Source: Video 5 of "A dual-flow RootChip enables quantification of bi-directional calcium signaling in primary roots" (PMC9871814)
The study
The authors grow Arabidopsis thaliana primary roots in a microfluidic chip with inlets at both ends of the observation chamber, so solutions can reach the root first at the differentiation zone or at the tip, on both sides or on one side only. They film cytosolic calcium during salt or drought-like (PEG) treatment.

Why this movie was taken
It is the one-sided salt test from the differentiation-zone end. One 9-day-old root expresses the calcium sensor G-CaMP3 (green, brighter when cytosolic calcium rises). 100 mM NaCl enters through inlet B (top) and control medium through inlet A (base), flowing side by side at 20 µl/min. Single panel, epifluorescence, 5x lens. The tapered end at right appears to be the tip, so the differentiation zone would be towards the left (inferred, not labelled). The printed clock runs from 0 to about 179 s, roughly 1.9 s between frames. Scale bar printed as 200 µm (the caption says 290 µm).

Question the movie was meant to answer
Does calcium fluorescence change when salt is given to one side of the root, and if so where, when and in what pattern?

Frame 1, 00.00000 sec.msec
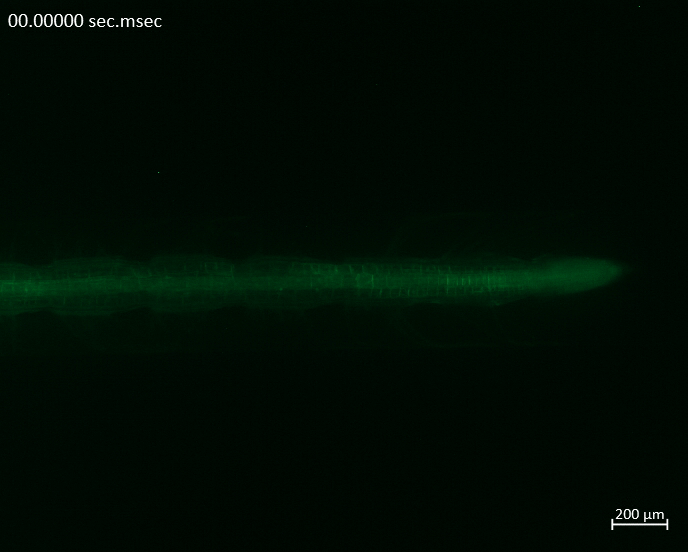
This Arabidopsis root is at or near rest, its cells holding cytosolic calcium low by pumping it out to the wall and into stores such as the vacuole. G-CaMP3 is accordingly dim along the organ, with no bright patch and no clear difference between the flank due to receive salt and the control flank. The somewhat brighter tip probably reflects small, cytoplasm-rich meristem cells and thicker tissue rather than higher calcium. Behind it, vacuoles in elongating and mature cells squeeze the cytosol into thin layers, so the sensor picks out cell ends as fine cross-lines; the brighter central band follows the stele, where narrow cells overlap in this widefield view.

The experiment asks what happens when NaCl reaches one flank, probably from the differentiation zone first. Salt is both an osmotic and an ionic stress: in other work, sodium binding to membrane sphingolipids and changes in membrane tension help open calcium channels, and local salt at the root tip launches a calcium wave through cortex and endodermis at roughly 400 µm/s. A response confined to the treated flank would point to local sensing; spread to the opposite flank or ahead of the salt would suggest cell-to-cell relay. This single frame only sets the baseline, and salt arrival cannot be seen directly.

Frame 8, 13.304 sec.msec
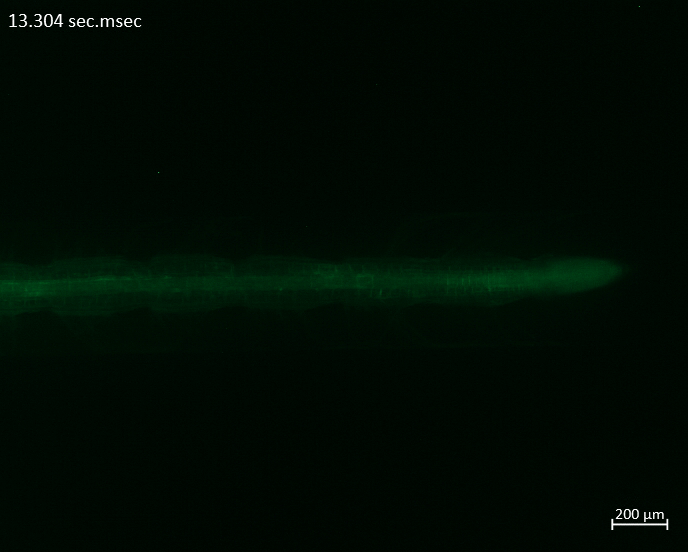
The root has not answered with a calcium rise in the first 13 s: no patch of G-CaMP3 brightens along either flank, and no front travels toward or away from the tip. Because root cells in other work raise cytosolic calcium within seconds of meeting salt, the likeliest reading is that NaCl has not yet reached this stretch at an effective concentration, though a slow response threshold cannot be excluded.

The signal instead falls, most in the cells leaving the meristem and elongating. Those 0.65-0.8 mm behind the tip lose about a fifth of their G-CaMP3, along with their crisp cross-lines, on both the salt-side and control flanks; the meristem and oldest tissue lose much less. The small last drop, about 5%, affects the medium too and is lamp dimming. The rest may be calcium settling after handling or the start of flow, since in other work control medium alone raised calcium in the outer cells of G-CaMP3 roots (PMC7503278). A slight focal shift is the main rival, because the stele toward the differentiation zone also looks sharper. Fading on both sides does not fit one-sided salt sensing.

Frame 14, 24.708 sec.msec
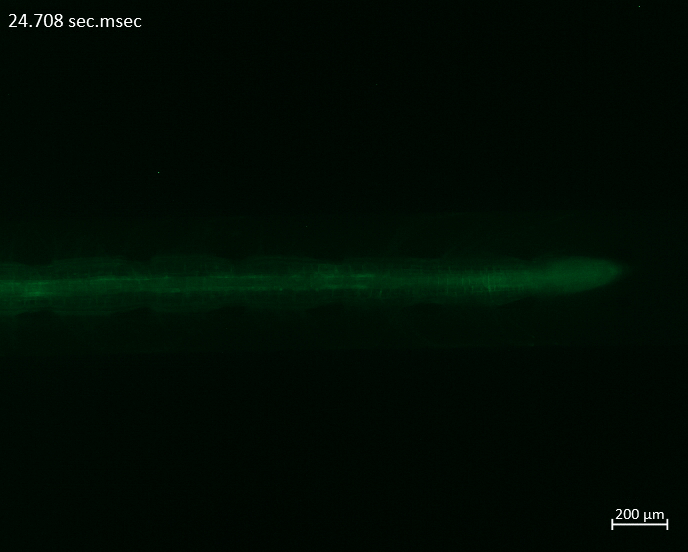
The root still shows no calcium wave 25 s into the clock. G-CaMP3 stays low in the outer tissues of both flanks, the tip holds its brightness, and nothing spreads along the organ. The salt-side epidermis and cortex, which should meet NaCl first, are not brighter than the control side, so effective salt probably has not reached them, or the rise is too small to see at this magnification.

The clearest change is in the stele. From about 19 s its cell files resolve into fine lengthwise strands, running from the differentiation zone to well behind the meristem, while outer cells look slightly fainter. This continues the earlier trend and appears along much of the stele without a travelling front. A continuing focal shift into the root's core explains strands sharpening as outer detail fades. A modest calcium rise in vascular cells remains possible; sustained brightening there, with the tip and flanks steady, would strengthen that reading.

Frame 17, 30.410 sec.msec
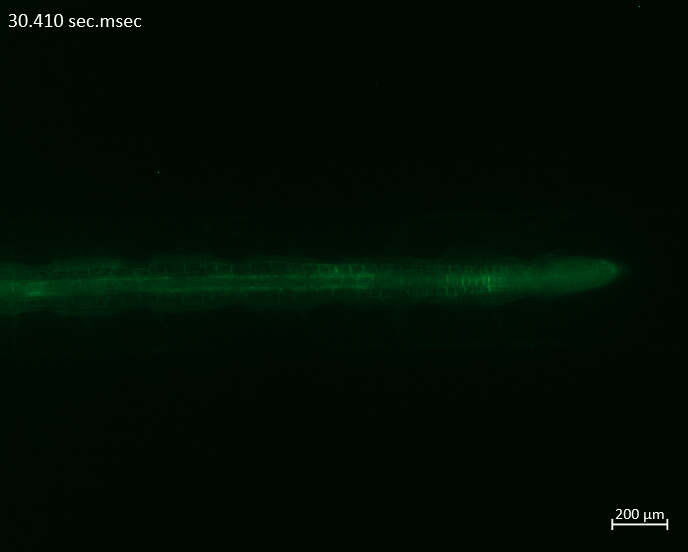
The root is starting its calcium response, clearly on the salt side. From about 26-28 s G-CaMP3 climbs in the outer cells of that flank, and by now it stands about 1.3-1.4 times its resting level, against 1.05-1.1 on the control side of the elongated region. Cortical or epidermal cells about 1 mm behind the tip gain bright box-like outlines, and the short cells leaving the meristem brighten across the root. Outlines are where a real rise should show, because the vacuole presses the cytosol into a thin peripheral layer. If salt is arriving, channels letting calcium in from the wall would be a likely source.

The haze between the outlines rises as well, which refocusing alone would not do, so the focal shift into the core that I suggested earlier no longer suffices. The root cap joins at the same time, about 1.25 times its resting level at the apex, while the meristem behind it gains only about a tenth. These separate regions start within a few seconds of each other, with no front yet running between them.

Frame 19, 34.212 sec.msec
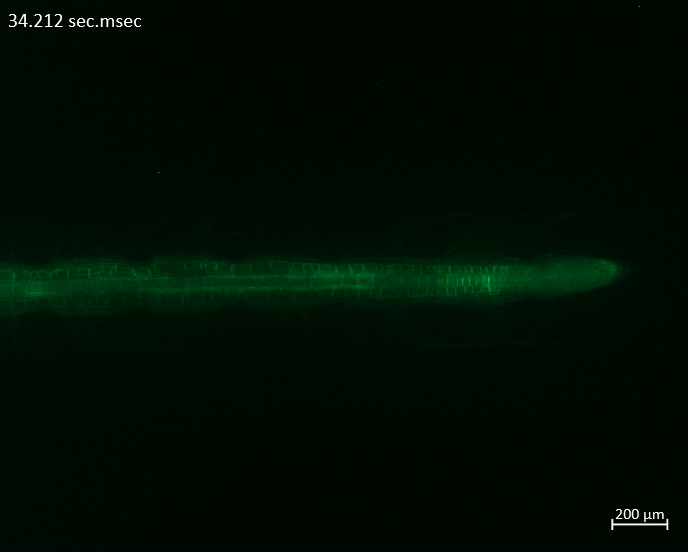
The salt-side outer tissues are now strongly engaged in a calcium response. From the differentiation zone to just behind the meristem, their probable cortical and epidermal cells gain bright G-CaMP3 outlines, joining the earlier patch into a nearly continuous row at about 1.7-2 times the resting level. The control side brightens too but lags, and it is graded along the root: about 1.6 times in the short cells, 1.4 in the elongated region and only 1.2 in the oldest tissue. Calcium signals relayed through plasmodesmata or the shared wall space could reach that flank, as could salt mixing across the two streams.

No orderly front runs from the differentiation zone on the salt side; the older flank follows the short cells by only one or two seconds. Salt carried along the flank by flow may trigger many cells almost together. The cap keeps brightening at its apex, to about 1.4 times rest, and the meristem gains slightly. The total light from the root has risen by about 30%, so more than refocusing is at work.

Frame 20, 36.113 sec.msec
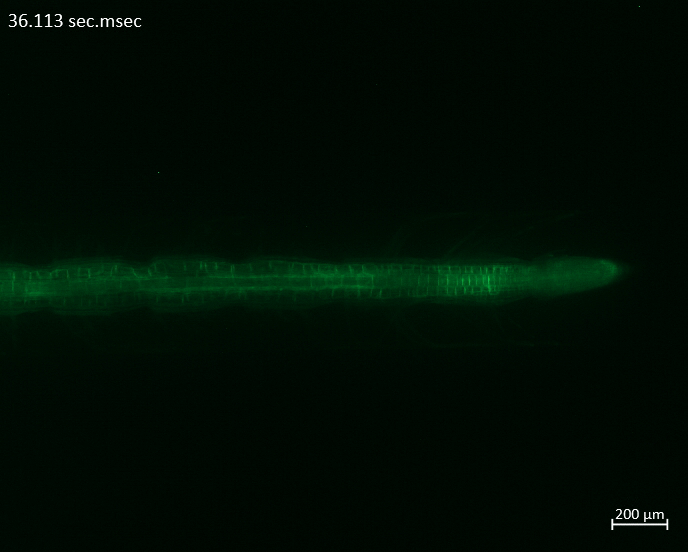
The calcium response is strengthening quickly and spreading through the thickness of the root. In under 2 s, G-CaMP3 rises by about a tenth or more on the salt side, to about twice its resting level, and the haze between cell outlines brightens along with the outlines themselves. Refocusing mainly redistributes light, so a gain this broad points to a real calcium rise, although some sharpening may still contribute.

The salt-side bias is still strong in the older root, about 1.9 times rest against 1.3 on the control side. It is smallest in the short cells behind the meristem, where the control side has already reached 1.9. The middle of the root lies between the two flanks. This order, salt side first, then the core, then the far side, fits a signal or salt itself crossing the root; out-of-focus light from neighbouring tissue must add some of the signal seen at the centre. The cap has also joined, at about 1.5 times rest, while the meristem gains much less, perhaps because its cells are less responsive.

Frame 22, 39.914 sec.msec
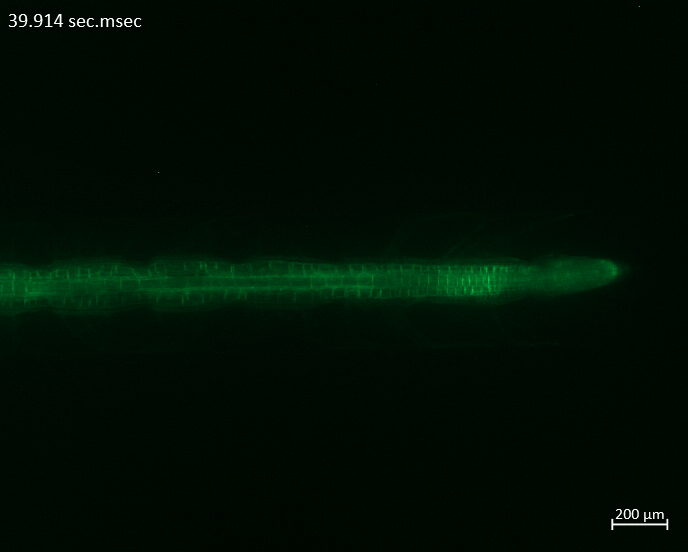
The calcium response is close to its height on the salt side and still building on the control side. It is strongest where short cells appear to leave the meristem and begin elongating, roughly 0.4-0.65 mm behind the tip by the printed scale bar, where G-CaMP3 reaches about 2.3 times its resting level. It brightens there in the haze between cell outlines as well as along them, which favours more cytosolic calcium over sharpening alone. The patch intensifies in place and keeps a fairly sharp shootward edge. Its cells may be especially responsive, although their denser cytoplasm and thinner vacuoles also put more sensor in view.

Salt-side cells of the older and elongated root now gain only slowly, at a little over twice rest, while control-side cells keep climbing, to about 1.9 times in the elongated region and 1.5 in the oldest tissue. The far side is therefore catching up from the tipward end, either by relay or because salt reaches it there first. The two strands bordering the stele stay distinct, perhaps marking endodermis or pericycle. The cap's apex has brightened to nearly twice rest.

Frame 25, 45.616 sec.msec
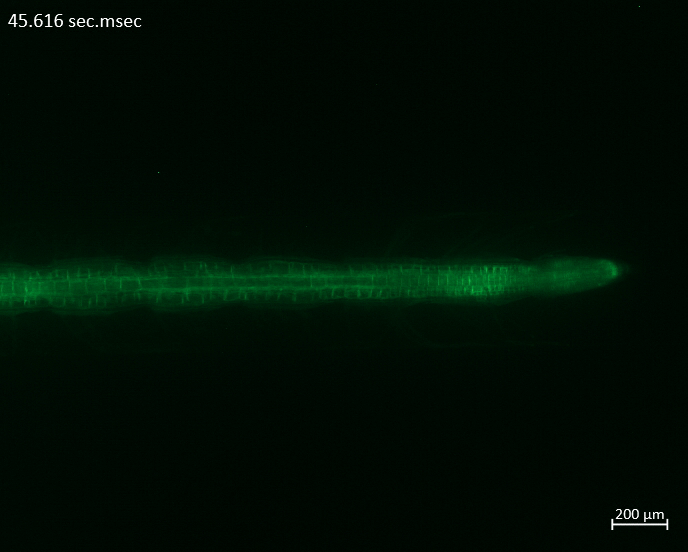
The root's calcium response reaches its overall height, at about 1.7 times the resting light, while its balance crosses to the control side. The short cells top out near 42-44 s at about 2.4 times rest. Salt-side cells already start to fall, from 2.2 to 2.0 times in the elongated region, whereas control-side cells there rise to about 2.3. A peak followed by early decline would fit calcium entry being overtaken by pumps that return it to the wall and stores.

A front is now resolvable on the control side, and it runs away from the tip. That flank passed 1.5 times rest at about 33 s in the short cells, 36 s in the elongated region and 39-40 s in the oldest tissue, about 200 µm/s by the printed bar; the salt flank did so everywhere within 1.5 s. Relay from the short cells toward the older root could produce this. Salt mixing across the streams is also possible, since mixing would be most complete downstream, near the tip if flow enters at the older end. The cap's apex is at its brightest, about twice rest.

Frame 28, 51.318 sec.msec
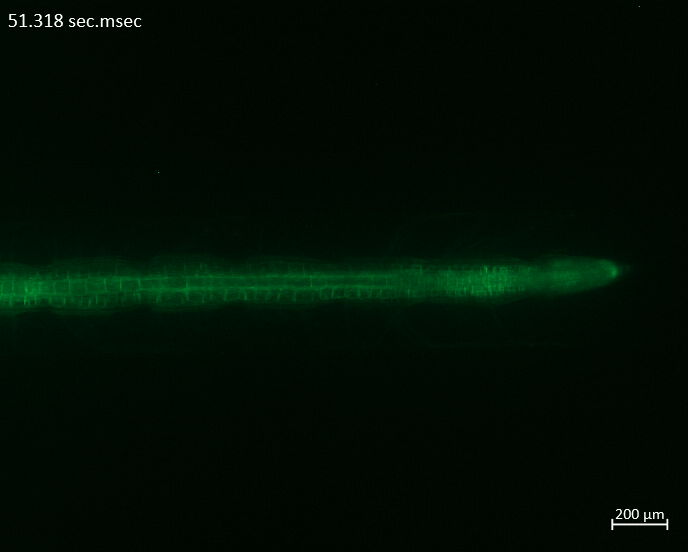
The calcium response is now easing on the salt side and in the short cells while it still builds in the older control-side tissue. Over these 6 s, G-CaMP3 on the salt flank falls from about 2.0 to 1.6 times its resting level, in the haze as well as along the outlines. The short cells fall from about 2.4 to 2.1. Control-side cells of the oldest tissue instead rise from 1.9 to 2.1 and those of the elongated region hold at 2.2, so the bias is opposite to the early one. Pumps and exchangers returning calcium to the wall and vacuole would explain why the tissue that responded first recovers first.

The strands bordering the stele stay crisp while salt-side outlines soften, so a small change of focal plane or roll may exaggerate the contrast between flanks, but it would not make two broad regions rise and fall in sequence. The meristem is at its highest, about 1.4 times rest, and the cap's bright apex begins to fade.

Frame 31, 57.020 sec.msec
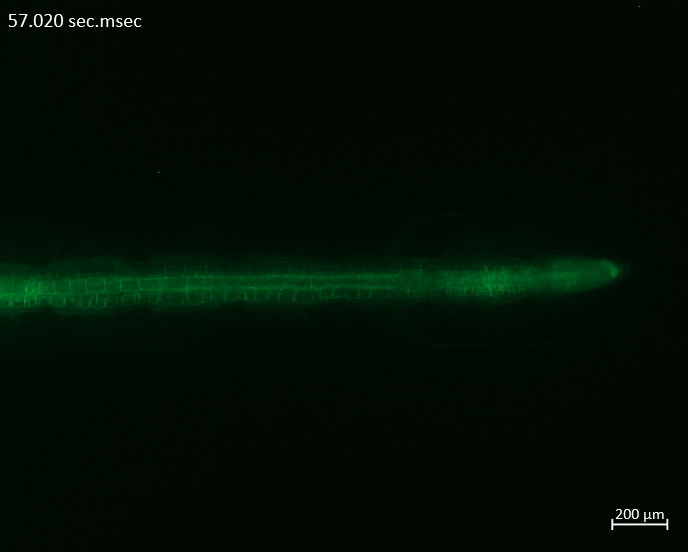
The calcium response is clearly subsiding along most of the root, except in the oldest control-side tissue, where it is only now at its height. G-CaMP3 in the short cells behind the meristem falls from about 2.1 to 1.8 times its resting level over these 6 s, and the salt flank of the elongated region drops to about 1.3. The oldest control-side cells stand at about 2.2 times, some 15 s after their salt-side neighbours peaked. This sequence strengthens the recovery I proposed at 51 s: each tissue seems to clear calcium after its own rise, rather than the whole root dimming together as bleaching would make it.

The strands bordering the stele stay distinct and end rather abruptly about 0.8 mm behind the tip by the printed bar. They do not surge on their own, so they show no separate response of endodermis or pericycle. The cap's apex remains bright but is fading, and no new one-sided rise appears on the salt side.

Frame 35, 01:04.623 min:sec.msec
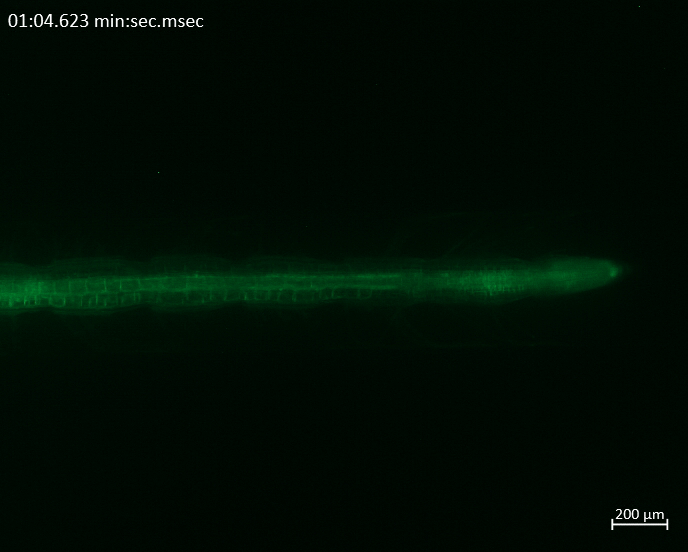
The calcium response continues to subside, fastest in the elongating region and the short cells behind the meristem. G-CaMP3 there dims over these 7.6 s in the haze between cells as well as along their outlines, from about 1.8 to 1.5 times rest in the short cells. The loss is clearest at the shootward end of the short-cell zone, leaving a smaller bright core nearer the meristem. Pumps and exchangers may be clearing calcium sooner in the cells further into elongation, but that is a guess.

The salt flank of the elongated region is now within about 15% of rest, while control-side cells remain high, about 1.7 times rest in the elongated region and 2.1 in the oldest tissue. The late-responding flank is therefore still recovering. The cap's apex fades as well, to about 1.6-1.7 times rest, and the meristem slips slightly. Losses that differ this much between regions exclude uniform bleaching as the main cause. No new calcium wave appears, nor any renewed rise on the salt side.

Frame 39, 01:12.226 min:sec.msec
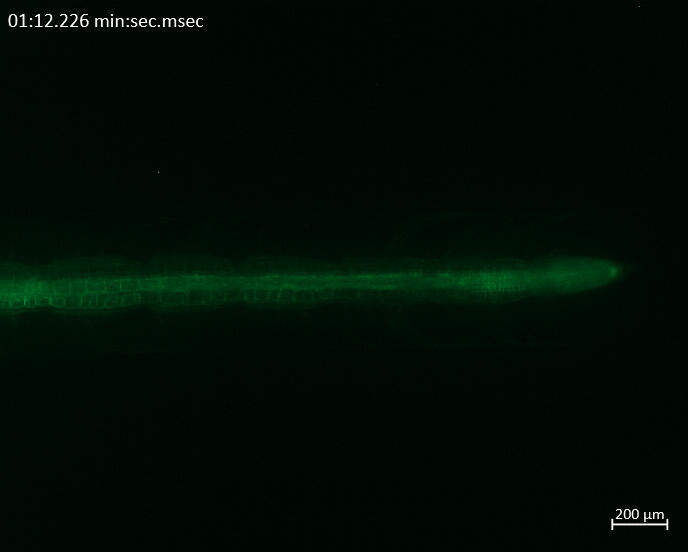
The root's calcium is still settling from its earlier high, along the older tissue as well as in the short cells behind the meristem. G-CaMP3 weakens gradually in the haze and outlines of the differentiation zone, and the bright core in the short-cell zone loses contrast. The extra dimming in the last 2 s, about 5%, affects the whole field including the medium and is not biological. The salt flank of the elongated region is almost back at rest, whereas control-side cells of the oldest tissue remain near 1.9 times. With no travelling front, this fits each region clearing calcium locally through its own pumps and exchangers.

The salt-side strand bordering the stele now reaches closer to the short cells, partly bridging the gap where it had ended, while control-side outlines fade. The strand gains continuity without a rise in the total light of that stretch, so the same cell files coming into focus is likelier than calcium moving tipward. The cap's apex keeps dimming slowly, and no renewed salt-side rise appears.

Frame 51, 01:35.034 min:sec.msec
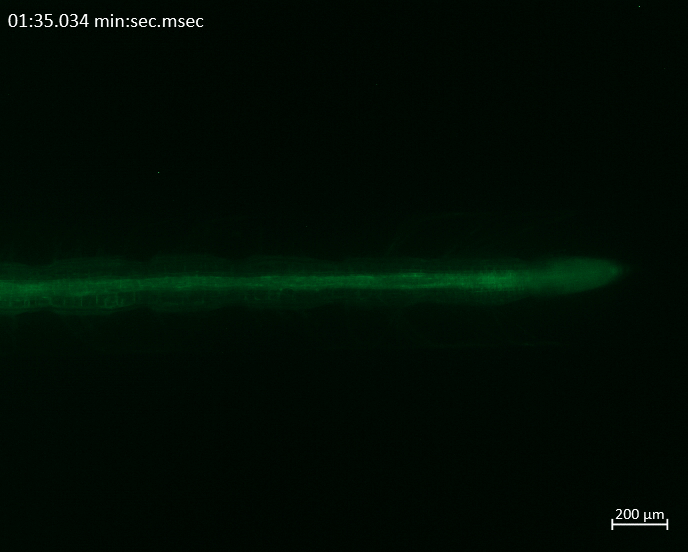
The root's outer tissues keep returning toward rest while its core becomes the brightest part, and a small second rise may be starting in the stele. Over these 23 s, G-CaMP3 fades in the older cortical or epidermal cells, last and most clearly in the box-like outlines on the control side, which fits calcium clearance in the flank that responded late. The stele and its bordering strands meanwhile become a narrower, more continuous band reaching the short-cell zone, where lengthwise strands largely replace the cross-outlines.

About 0.65-0.8 mm behind the tip the stele does not just sharpen: the light summed across the whole width of the root rises there by up to about a tenth while the older root falls. A focal plane settling into the midline would redistribute light rather than add it, and root hairs beside the root stay about as sharp. A late calcium rise in vascular or endodermal cells is therefore plausible, perhaps as sodium or the osmotic change reaches the interior, though the sensor cannot say which. The cap's bright point dims. Neither flank shows a renewed response to salt.

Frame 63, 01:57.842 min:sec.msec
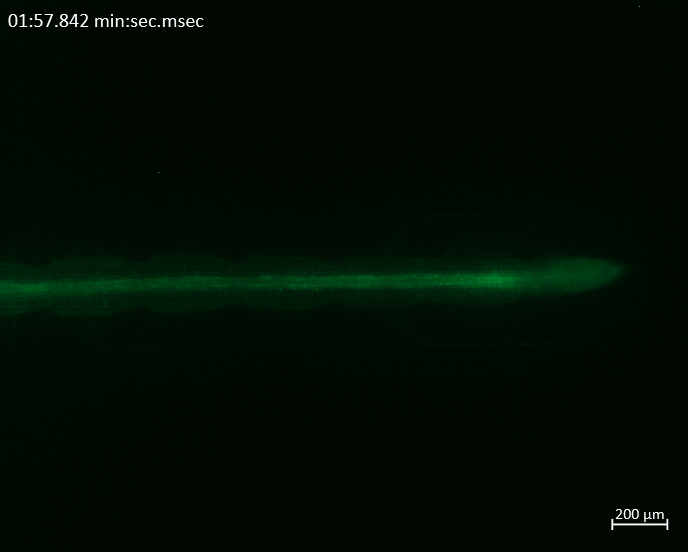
The root's outer tissues now look close to quiet, and the signal that remains is concentrated in the stele. In the older root, the last box-like G-CaMP3 outlines, in control-side cells probably of the cortex, fade gradually over about 12-15 s without a moving edge. The salt flank and the control flank are both near their starting level, so their cytosolic calcium is probably close to rest.

The stele stays lit while the haze around it thins, becoming a cleaner, continuous band. At its tipward end, about 0.45-0.6 mm behind the tip, young vascular and neighbouring cells form a compact core that brightens by about a tenth, even when the light is summed across the root. The stele a little further back, about 0.7 mm from the tip, reached its late high near 105 s and has stopped gaining. The late inner rise thus seems to be shifting slowly toward the tip, which steady focusing on dense cells would not explain. Calcium in these cells is the likely reading, although narrow, cytoplasm-rich cells also pack more sensor into view. The meristem and cap hold nearly steady, and the salt-side flank shows no second response.

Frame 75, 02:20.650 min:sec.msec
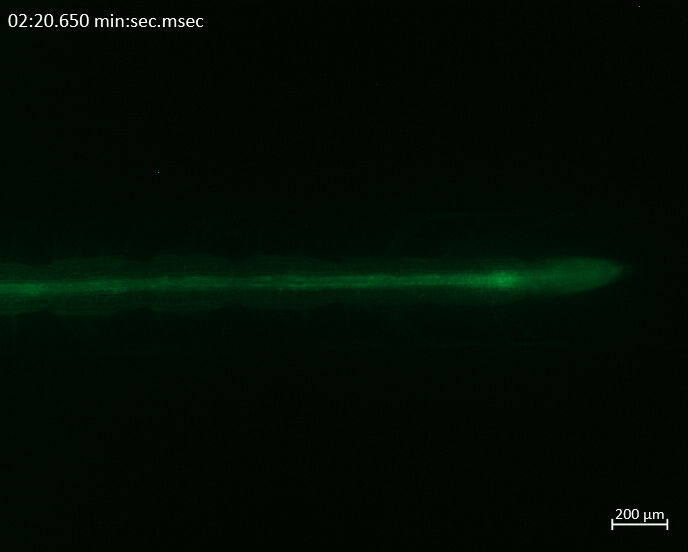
The root's outer tissues stay quiet on both flanks while the late signal in its interior creeps toward the tip. Over these 23 s, G-CaMP3 weakens gradually in the stele of the elongated region, where the band thins into separate lengthwise strands, which fits slow local clearance of calcium.

The core of young vascular and neighbouring cells about 0.45 mm behind the tip changes shape. Its shootward shoulder, about 0.5-0.6 mm from the tip, loses about a tenth, its tipward side gains about a tenth, and its brightest part becomes more compact and slightly brighter. Dense cytoplasm alone would hold a constant signal, so this opposite change on the two sides favours a real, slow handover of elevated calcium to younger cells. From the stele 0.7 mm behind the tip at 105 s to this core at about 140 s, the late high has moved at only some 5-10 µm/s, much slower than the earlier rise on the control flank. The spread of sodium or water loss through the interior might set such a pace, but this is a guess. The meristem and cap stay steady.

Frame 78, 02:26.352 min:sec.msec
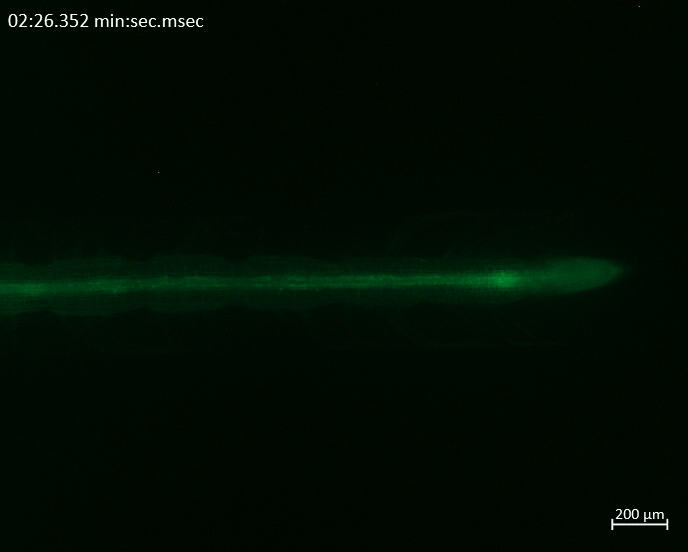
The root stays quiet in its outer tissues, with no renewed rise on the salt side and no difference opening between the flanks over these 5.7 s. G-CaMP3 in the stele is unchanged or very slightly weaker, and the core of young vascular and neighbouring cells keeps its place and brightness. Meristem and cap are also steady. A brief dimming on the way, at about 143-145 s, affects the whole field equally and has already reversed.

The stele's paired strands look a little cleaner just shootward of the core, while faint root hairs on the control side become slightly clearer. Hairs and stele sharpening together without brightening point to a small focal shift rather than a calcium change. The core's persistence fits calcium still being held up in those cells, though their dense cytoplasm also holds more sensor. If salt is still flowing, the outer cells are probably balancing calcium entry with removal, or their channels have become less responsive; these frames cannot separate the two.

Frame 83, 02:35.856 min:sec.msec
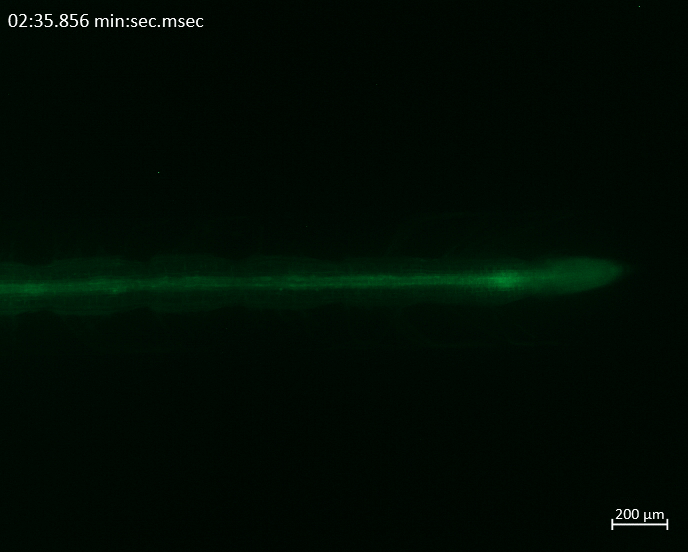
The inner calcium signal is easing a little while the outer tissues stay quiet over these 9.5 s. G-CaMP3 falls by about 5% along the stele and slightly more in the core of young vascular and neighbouring cells, mostly on its shootward side, whereas the meristem and cap do not change. The difference between regions means this is not lamp or bleaching alone. Both flanks remain dim, and no one-sided rise appears. The outer cells therefore show a single early transient with no visible repeat, followed by a slower signal confined to the interior, although a weak or deep response could be missed in this widefield view.

The root also keeps its outline and does not bend. One-sided salt should draw water from the treated flank, so strong unequal shrinkage would probably curve the organ. Either water loss is small, similar on both flanks, or restrained by the cell walls and chamber; these frames cannot tell which, nor confirm that salt is still confined to one side.

